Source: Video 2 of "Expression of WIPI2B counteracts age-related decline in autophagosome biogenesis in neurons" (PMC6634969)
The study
The authors culture dorsal root ganglion (DRG) neurons from mice of different ages and use live spinning-disk confocal microscopy to follow how autophagosomes (double-membraned vesicles that enclose material for breakdown) form at axon tips.

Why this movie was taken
It is one of a set of two-colour movies used to compare the assembly of autophagy proteins in neurons from young adult and aged mice. It shows the distal neurite of one DRG neuron from an aged mouse (16-17 months), about 2 days in culture. Top panel: GFP-LC3B (labelled LC3B), which labels autophagosome membranes and is also present diffusely in the cytoplasm. Middle: mCherry-ATG13 (labelled Atg13), part of the autophagy initiation complex. Bottom: merge, LC3B green and ATG13 red. The authors added arrowheads to the merge: solid ones track one punctum, hollow ones a second. Retrograde (towards the cell body) is to the right. Frames are 3 s apart; the printed clock (min:s) runs from 00:00 to 09:15. Scale bar 2 µm. Each image is repeated several times in the file.

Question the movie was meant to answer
In the axon tip of a neuron from an aged mouse, how do ATG13 and LC3B puncta behave over time, and in relation to each other?

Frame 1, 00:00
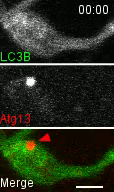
This axon tip is a main site of autophagosome formation in a neuron, far from the cell body where most degradation is completed. From other work, ATG13 acts with ULK1, FIP200 and ATG101 in the initiation complex, which gathers at ER-associated sites and promotes production of PI3P, a lipid that recruits later factors. These attach LC3B to phosphatidylethanolamine on the growing phagophore, so a productive site normally gains an LC3B punctum, often maturing into a ring, as ATG13 departs within minutes. The finished autophagosome then travels retrograde on dynein. The movie tests whether an aged neuron still makes that handover.

Here the swollen distal neurite has already concentrated ATG13 into one compact, bright punctum, roughly 0.7 µm across, near the margin of the swelling. Because it is present at the first frame, its age is unknown. LC3B fills the swelling and the thinner axon leading toward the cell body as a grainy haze, with no distinct punctum or ring standing out at the ATG13 site, so most of it appears cytosolic. The site may be an early initiation event about to recruit LC3B, or an older assembly that has stalled; a single frame cannot separate these. What matters next is whether LC3B accumulates there and ATG13 leaves.

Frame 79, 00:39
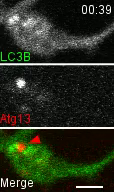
The initiation site holds its ATG13 through these 39 s and does not yet make a lasting handover to LC3B. The punctum shuttles back and forth by up to about a micrometre within the swelling, and its dimming at 00:18 reverses by 00:24, so this is probably a shift in focus rather than ATG13 release. That mobility suggests a site carried by a moving membrane, perhaps ER, or by the swelling's own movements.

LC3B, diffuse at the start, now forms several small, changeable puncta. Some come close to ATG13, with partial overlap at 00:06 and 00:30, but at 00:39 two bright patches flank it rather than coincide with it. No ring forms, so these may be passing neighbours or a tentative recruitment.

A separate LC3B punctum without detectable ATG13 moves from the axon into the swelling between 00:06 and 00:18, away from the cell body, then is lost from view. It is probably an already formed autophagic vesicle making a short anterograde run.

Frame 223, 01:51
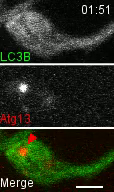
The initiation site still has not handed over to LC3B: ATG13 remains a compact, bright punctum at 01:51, with no sustained loss and no LC3B punctum or ring building on it. It drifts about 1 µm toward the axon by 01:15, then returns by 01:39, so this is local wandering rather than the directed retrograde run of a finished autophagosome.

LC3B stays clustered in changing small puncta around the site through 01:39, then gives way to mostly diffuse signal at 01:51. It coincides with ATG13 in isolated images, most clearly at 01:06, but is gone again 3 s later. In most images LC3B is about 15% lower at the ATG13 punctum than just around it, and this LC3B-poor spot travels with the assembly. That favours neighbouring vesicles over LC3B being attached to a phagophore here. Dense protein or membrane at the site may be leaving little room for cytosolic LC3B: in other cells ATG13 assemblies sit on tubulovesicular membrane beside the ER (PMC4987534).

ATG13 has now persisted for at least 111 s, still compatible with a slow productive event, though the missing LC3B makes a stall more plausible. A faint, diffuse ATG13 patch nearer the axon at 01:39 and 01:51 may be a weak second assembly, but a similar faint patch at 00:39 did not last.

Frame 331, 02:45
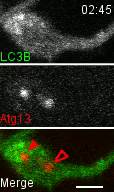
The axon tip now holds two ATG13 assemblies, and neither has an LC3B punctum or ring growing on it. The second, marked by the hollow arrowhead, stands out at 02:45 about 2 µm from the first, near where the swelling narrows into the axon. It lies close to the faint patch seen at 01:51, and weak signal returned there at 02:27 and 02:33, so that patch may have been the same site, assembling slowly or sitting out of focus. It is still barely detectable at 02:42 and bright 3 s later. Such an abrupt rise could be a burst of ATG13 recruitment, but drift into the focal plane is at least as likely.

The first site fades strongly at 02:27 yet is compact again by 02:30, so ATG13 was probably not released and replaced. It has now lasted at least 165 s. LC3B regroups into bright puncta in the distal swelling, but they lie beside this site and change separately from it, while LC3B at the second site stays diffuse. A stall at the first site gains some support; the second is too newly visible to judge.

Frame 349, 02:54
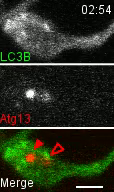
The second ATG13 assembly now shows the first hint of a possible handover. It is compact and bright at 02:48, then weakens by 02:51 and is a grainy, spread-out patch at 02:54, when an LC3B punctum stands out beside it at the margin of the swelling. LC3B could be attaching to a phagophore as the initiation complex disperses, but the two signals only partly overlap. ATG13 brightened and faded within 9 s, which suits movement through the focal plane at least as well as release, and a weak LC3B spot already lay along that margin at 02:45, so this may be a neighbouring vesicle. LC3B must persist here, ideally as a ring, to count as productive.

The first site remains bright and compact after at least 174 s, with LC3B clusters only around it, so it still looks stalled. The two sites also close from about 2 µm to just over 1 µm apart, each moving about half a micrometre, probably carried on mobile membrane rather than merging.

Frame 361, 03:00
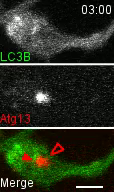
The two ATG13 assemblies have met. The first site moves about 0.7 µm toward the axon in 3 s, closing most of the gap, and by 03:00 the pair forms one bright patch about 1 µm long, broader than the first site alone. Such a quick step suggests transport on a moving membrane, perhaps ER or a vesicle, rather than slow drift. The assemblies could be fusing, tethering on shared membrane or only overlapping below the resolution limit. My earlier leaning against merging now looks less secure; whether they separate again will help decide.

The possible handover at the second site does not hold. Its marginal LC3B punctum has lost definition by 02:57, and no ring replaces it, which favours a passing vesicle. At 03:00 an LC3B spot lies just distal to the joint ATG13 patch, beside it rather than on it. ATG13 therefore persists without clear LC3B recruitment, now at least 180 s for the first site.

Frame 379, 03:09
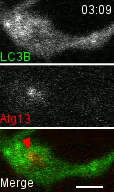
The two ATG13 assemblies were close neighbours at 03:00 rather than irreversibly fused: by 03:03 they resolve again as two weaker patches just under 1 µm apart. At 03:06 ATG13 is one compact, bright punctum lying between those two positions, nearer the first. The second site may have coalesced with the first or left the focal plane. At 03:09 the signal is dim and grainy, with a faint tail toward the axon where the second site could still sit, so repeated contact, perhaps on shared membrane, fits better than completed fusion.

The dimming at 03:09 could begin ATG13 release, but the signal also weakened at 03:03 and recovered within 3 s, so focus or shape changes remain likelier.

A small LC3B punctum stays roughly half a micrometre from ATG13 at 03:03 and 03:06, then fades into the haze without forming a ring. It is probably a neighbouring vesicle, and after at least 189 s the first site still shows no convincing handover.

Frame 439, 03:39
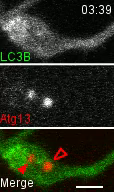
The two ATG13 assemblies separate again, so their close contact did not end in lasting fusion. One compact punctum with a faint tail toward the axon remains at 03:12 and 03:18, then two bright puncta resolve at 03:24, about 0.7 µm apart, and the gap widens to about 1.3 µm by 03:39. The second site does most of the moving, toward the axon, while the first stays nearly in place. They were probably overlapping or briefly tethered on shared membrane, although a merged assembly dividing would look similar. The second site's short shift is not yet a sustained retrograde run.

The dimming at 03:09 was not lasting ATG13 release, since both sites are bright by 03:27. The first then weakens modestly, within its earlier fluctuations, while the second stays strong. LC3B puncta come and go in the distal swelling, but neither site gains a punctum or ring. ATG13 persistence at the first site, now at least 219 s, strengthens the case for a stall; the second, followed for about 54 s, remains undecided.

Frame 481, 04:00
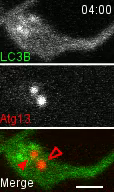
Both ATG13 assemblies persist and approach each other again, so the separation at 03:39 was another phase of local wandering rather than the start of retrograde transport. They stay about 1.2-1.5 µm apart through 03:57, then close to about 1 µm by 04:00, as each shifts about 0.4 µm toward the other within 3 s. They remain resolved. Repeated approach and separation suggest probable confinement on shared or neighbouring membrane, perhaps ER, though movements of the swelling itself could contribute to the slower drifts.

ATG13 at the first site brightens at 03:45, dims and recovers by 04:00, so neither site shows sustained release. A small LC3B spot lies between the sites around 03:42-03:48 but does not persist as a growing structure. At 04:00 one LC3B patch sits about half a micrometre from the first site and a brighter one farther distally, while the second site has only diffuse LC3B. With at least 240 s of ATG13 at the first site and 75 s at the second, a stall remains likelier for the first.

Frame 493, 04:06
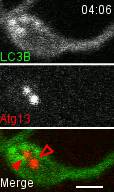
The two ATG13 assemblies now move as a pair. Both shift roughly half a micrometre away from the cell body in 6 s, the first leading at 04:03 and the second catching up by 04:06, and they stay resolved just under 1 µm apart. Part of this is probably the swelling itself changing shape, because its outline and some LC3B patches shift the same way, so it is weak evidence for motor-driven transport. Staying close while moving still suits attachment to shared or neighbouring membrane.

LC3B reorganises around the pair without loading onto it. A streak along the swelling's margin at 04:03 gives way at 04:06 to separate puncta in an arc around the distal side and margin. That arc spans almost 2 µm, too broad for a typical autophagosome ring, so it is probably several neighbouring vesicles. Signal at the second site stays diffuse. With ATG13 retained for at least 246 s at the first site and 81 s at the second, the handover is still missing.

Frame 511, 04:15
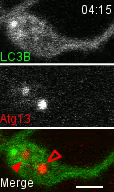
The pair of ATG13 assemblies comes apart again, so the shared movement at 04:06 did not reflect a fixed link between them. They close to about 0.6 µm at 04:09, then open to about 1.6 µm by 04:15, chiefly because the second site jumps roughly 0.6 µm toward the axon in the last 3 s. The first stays nearly in place, so movement of the whole swelling cannot explain this; probably the second site's own membrane is pulled or carried. One step is not yet a retrograde run.

ATG13 at the first site weakens from 04:09 and is dim and grainy at 04:12 and 04:15, while the second stays bright. That argues against general bleaching and could be the start of local release, but earlier dimming recovered and a small shift in depth could do the same.

LC3B is clustered distally until a compact punctum stands out at 04:15, about 0.9 µm from the first site. It looks like a neighbouring vesicle, so neither site has yet handed over to LC3B.

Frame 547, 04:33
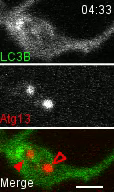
The first assembly regains its ATG13, so the dimming around 04:12-04:15 was not lasting release: it is compact again by 04:21 and stays so, though weaker than the second site. The two sites remain separate, 1.5-1.9 µm apart, and end about 0.4 µm closer to the axon. Their small back-and-forth steps still suit local wandering rather than retrograde transport.

LC3B comes closer to the first site without a secure handover. The compact distal punctum of 04:15 breaks up by 04:18, probably as a vesicle leaves focus. LC3B gathers beside ATG13 at 04:27, and at 04:30 forms a faint, incomplete arc around it, about 1 µm across. That could be an early phagophore. Throughout this interval, though, LC3B is roughly 30% lower on the ATG13 punctum than just around it, so the arc more likely marks LC3B-rich cytoplasm and clustered vesicles outlining an LC3B-poor assembly. By 04:33 the bright LC3B lies distal to the site and the arc is not clear.

ATG13 has now persisted for at least 273 s at the first site and 108 s at the second, where LC3B remains diffuse. A stall also becomes more plausible at the second.

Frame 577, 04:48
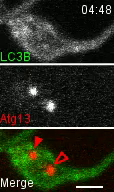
The first assembly makes a short excursion and returns, keeping its ATG13 throughout. It drifts about 0.5 µm away from the cell body by 04:42 while ATG13 dims, widening the gap to the second site to just over 2 µm. By 04:45 it has moved back almost as far and is bright again, and by 04:48 the gap is about 1.7 µm. Because dimming and recovery accompany movement, the site was probably carried out of focus and back, although rapid ATG13 exchange is possible. The second site stays bright and creeps only about 0.3 µm toward the axon.

LC3B touches the first site without staying. A punctum abuts its distal side at 04:36 and disperses by 04:39; overlap rises again at 04:45, with ATG13 bright, but is weak at 04:48. These could be brief, failed attempts at recruitment, but passing vesicles fit equally well. The second site gains no LC3B punctum. With ATG13 retained for at least 288 s and 123 s respectively, stalling remains the better reading.

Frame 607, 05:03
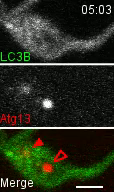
The first assembly loses much of its compact ATG13 signal while the second keeps its own, so the change is local rather than general bleaching. ATG13 stays bright at the first site through 04:54, drops within 3 s, and remains a weak, grainy patch from 04:57 to 05:03. This could be the start of complex release, but the dimming around 04:12-04:15 lasted about as long and reversed. The site also shifts about 0.6 µm away from the cell body overall, so it may have slipped out of focus again.

LC3B overlaps the fading site more at 04:57 and 05:00, as expected of a handover, but the signal is only patchy by 05:03 and no ring forms. With less ATG13, the surrounding LC3B also shows through more in the merge. The brightest LC3B patch at 05:03 lies over 1 µm farther distally, probably a separate vesicle.

The second site retains ATG13 for at least 138 s without an LC3B punctum, which supports a stall there. At the first, continued dimming with lasting LC3B would weaken that reading.

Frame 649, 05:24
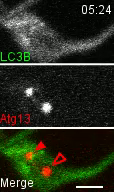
The first assembly recovers its compact ATG13, so the loss that began at 04:57 was not a completed release. It sinks to a faint, broad haze at 05:06-05:09, its lowest yet, then brightens step by step through 05:15 and 05:18 and is bright by 05:24. This dip lasted longer than earlier ones. A site that blurs as it fades and sharpens as it returns has probably left and re-entered the focal plane. Dispersal and re-recruitment of ATG13 at the same place is possible, and would suggest repeated failed initiation. As it recovers, it moves about half a micrometre toward the second site, and the gap narrows from about 2.3 µm at 05:12 to about 1.7 µm.

LC3B does not take over while ATG13 is low: a patch near the site at 05:06 does not last. Separate distal puncta at 05:18 give way to a band beside the site at 05:24, with no ring, probably clustered vesicles. The second site stays bright without its own LC3B punctum. With ATG13 at least 324 s and 159 s after first detection, stalling again looks likelier at both.

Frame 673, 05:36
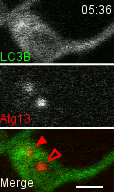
Both ATG13 assemblies dim together at 05:36, after staying compact and bright through 05:33, so a shared cause such as a small change in depth is likelier than two complexes dispersing at once. The swelling's outline hardly changes in those 3 s, yet the second site moves about 0.4 µm away from the cell body and the first about 0.2 µm toward the margin. Unequal steps inside a nearly still swelling point to movement of the sites' own membranes. The first loses more signal, becoming a weak, grainy patch, so some local release there remains possible. The gap between them varies only between about 1.4 and 1.8 µm, with no retrograde run.

LC3B rearranges beside the first site again. The distal band breaks into puncta, one about half a micrometre from ATG13 at 05:30, and by 05:36 a broader patch lies about half a micrometre distally, overlapping it at the edge without forming a ring. These are probably neighbouring vesicles, though tentative recruitment is possible. The second site still lacks an LC3B punctum. Stalling remains the better reading, now at least 336 s and 171 s after first detection.

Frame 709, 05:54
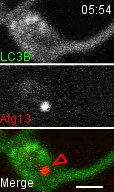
The first assembly now gives its best candidate for a handover. Its ATG13 flickers but stays detectable through 05:51, when an LC3B punctum that lay beside it at 05:48 coincides with it. By 05:54 ATG13 has fallen to a faint haze, while LC3B remains as a short, bright patch within about 0.4 µm, toward the swelling's margin. That order fits LC3B attaching to a phagophore as the initiation complex leaves, but it rests on two or three frames, and both longer ATG13 losses here reversed. A vesicle crossing the site as it slips out of focus remains plausible. The authors' solid arrowhead also disappears at 05:54.

The second assembly recovers within 3 s of the shared dimming at 05:36 and brightens further, so the first site's final loss is local. It moves about 0.4 µm toward the axon by 05:42, then stays nearly still, widening the gap to about 2 µm. After at least 189 s without an LC3B punctum, it still looks stalled.

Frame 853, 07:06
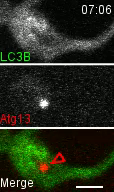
The first assembly regains ATG13, so the candidate handover at 05:54 was not a completed one. Its ATG13 stays a faint haze for about 18 s, returns as a small punctum at 06:12-06:15, then flickers and is brightest at 06:27 and 06:39. LC3B remains concentrated within about 0.4 µm of the site until 06:12, the longest association so far, but forms no ring. When ATG13 is sharp again at 06:15 and 06:27, LC3B there is no higher than around it. The punctum may have re-entered focus, or ATG13 may have been recruited again nearby. It shifts about 0.6 µm toward the axon by 06:42, weakening after 06:39, and from 06:48 only haze remains apart from a weak patch at 06:54.

LC3B gathers as a band beside that fading site at 06:48-06:54 and remains nearby at 07:06. This is another possible handover, but the band is over 1 µm long and irregular, so clustered vesicles are at least as likely.

The second site barely moves and keeps its bright ATG13, now for at least 261 s. LC3B at its centre is about a third lower than just around it, with no punctum or ring, making it the clearer case for a stalled assembly.

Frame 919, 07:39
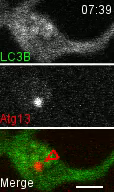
The second assembly still holds its ATG13 without a handover, while the first has not reassembled. The second moves about half a micrometre away from the cell body by 07:12, stays there until 07:21, steps back within the next 3 s, and is distal again by 07:39. This reversible motion suggests probable attachment to mobile membrane, perhaps ER, and is not the sustained retrograde run of a finished autophagosome. Its ATG13 dims at 07:21 but recovers by 07:24, so the complex was not lost. After at least 294 s it still has no LC3B punctum or ring, and LC3B stays about a third lower at its centre than just around it, strengthening the stall reading.

At the first site, ATG13 has been no more than weak haze since 06:48, about 51 s and longer than earlier losses, so true release is more plausible, though drift out of focus remains possible. LC3B nearby forms a compact patch at 07:12 that spreads by 07:15. The brightest small puncta at 07:27 and 07:39 occupy different places, 1.1-1.3 µm from the second site, so they do not trace one growing autophagosome and are probably mobile vesicles.

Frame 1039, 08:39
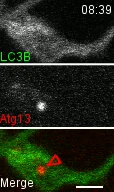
The second assembly still keeps its ATG13 without handing over to LC3B, now for at least 354 s. It moves about half a micrometre away from the cell body by 07:48, stays almost still until 08:18, then returns about 0.6 µm toward the axon by 08:27 and edges slightly farther by 08:39. These pauses and reversals again suggest carriage by mobile membrane. ATG13 is modestly weaker for most of 07:54-08:18 but is compact and bright by 08:27, so it was not released.

LC3B puncta come within about 0.7 µm of the site at 07:45, then brighten near the swelling's margin from 07:48 to 07:57, 1.2-1.6 µm away; later their bright spots shift distally and form a band by 08:39. They are probably vesicles moving separately. No ring forms on ATG13, where LC3B remains about 30% lower than just around it. This LC3B-poor spot moves with the assembly, so it is probably a dense protein or membrane cluster that excludes cytosolic LC3B.

A faint ATG13 patch appears in the distal swelling at 08:39, over 2 µm from the second site and next to LC3B-rich cytoplasm. It could be the first assembly returning, a new weak site or diffuse ATG13, so permanent release at the first site remains unproven.

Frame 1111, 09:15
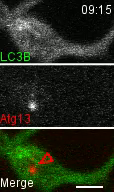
The second assembly ends the movie still holding ATG13 without a handover, 390 s after it was first detected. It moves about 0.25 µm away from the cell body by 08:45, barely shifts until 09:03, then goes another 0.5 µm the same way by 09:15, opposite to the retrograde run of a finished autophagosome. Its ATG13 weakens modestly from 09:09, within earlier fluctuations, so release has not been shown.

The faint distal ATG13 patch is strongest at 08:42-08:45, disperses by 08:57 and flickers weakly at 09:06, without becoming compact. LC3B puncta appear around 09:03, one within about 0.7 µm of where it had been and another about 1 µm from the second site, but neither persists as a discrete structure or ring. A brief recruitment is possible; passing vesicles fit better.

Overall, this aged axon tip clusters ATG13 and contains mobile LC3B puncta, but the two stay largely uncoupled. The second site never gains an LC3B excess; LC3B is instead about a quarter lower on it than just around it. It probably stalled after initiation, before stable LC3B recruitment; the first site's fate is unresolved. One neuron cannot show that age is the cause.

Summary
Autophagosomes form at axon tips. From other work, ATG13 and its ULK1-complex partners mark the initiation site, LC3B is attached to the growing phagophore, ATG13 leaves within minutes, and the finished vesicle travels toward the cell body. In this aged axon tip, ATG13 assembles but no lasting handover to LC3B is seen.

The first site is present at 00:00. Its ATG13 repeatedly dims and recovers until 05:51, becomes haze, returns at 06:12-06:15, flickers, is last bright at 06:39 and is haze again from 06:48. The second site stands out at 02:45 and is still compact at 09:15, 390 s later. The two meet at 02:57-03:00, separate, approach and part again (1.6 µm apart at 04:15), and dim together at 05:36, probably through a shared focus change. Both wander locally without a sustained retrograde run. LC3B stays largely diffuse, with short-lived puncta and bands in the distal swelling that are probably mobile vesicles.

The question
ATG13 puncta are long-lived, while LC3B puncta are brief and mostly lie beside them. The second site holds ATG13 for 390 s without acquiring a stable LC3B punctum or ring; LC3B is typically 20-35% lower on it than just around it, which fits a stall after initiation. In a productive event in another aged neuron from this study, LC3B rises to about three times its surroundings within seconds to tens of seconds, ATG13 leaves a little over a minute later, and LC3B stays compact for at least another minute. The best candidate handover here, at the first site from 05:51 to about 06:12, reaches only about 1.5 times its surroundings and ends with ATG13 returning.

The movie answers the question partly: clearly for the second site, but not for the first, whose ATG13 losses could be release or drift out of focus. Without a young neuron here, it cannot show that age is the cause; the study's own movie legends describe stalled events in a young adult neuron too.

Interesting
1. ATG13 assemblies are LC3B-poor spots. LC3B dips at the first site through most of the time before 04:57 and at the second throughout, and the dip often travels with the punctum (04:15, 07:06-08:18). Dense protein or membrane may exclude cytosolic LC3B; ATG13 sites in other cells are tubulovesicular membrane (PMC4987534). The dip is measured, its cause is a guess. A free fluorescent protein as volume marker, then correlative electron microscopy, would test it.

2. The ATG13 sites meet and part (02:57-03:24, 04:09-04:15). They may be tethered to shared or neighbouring mobile membrane, perhaps ER. The contact is clear, though fusion followed by division is not excluded; the tether is a guess. An ER marker with fast volumetric imaging would test it.

3. The first site's ATG13 falls and returns (04:57-05:24, 05:54-06:27). This could mean repeated failed initiation, with ATG13 leaving and being recruited again. In other cells, ATG13 returns repeatedly to one target during mitophagy (PMC8143212). I have low confidence, because focus drift could explain most dips. Volumetric imaging would exclude drift, and photobleaching single puncta would measure exchange.

4. LC3B puncta appear without detectable ATG13, one moving about 2 µm into the swelling in 12 s (00:06-00:18). They may be autophagosomes made earlier or elsewhere, so the tip could hold vesicles while local initiation stalls. I am moderately sure they are separate from the ATG13 sites, but not of their identity. LAMP1 or LysoTracker would reveal maturation, and a lipidation-deficient LC3B mutant would show whether the puncta require membrane attachment.

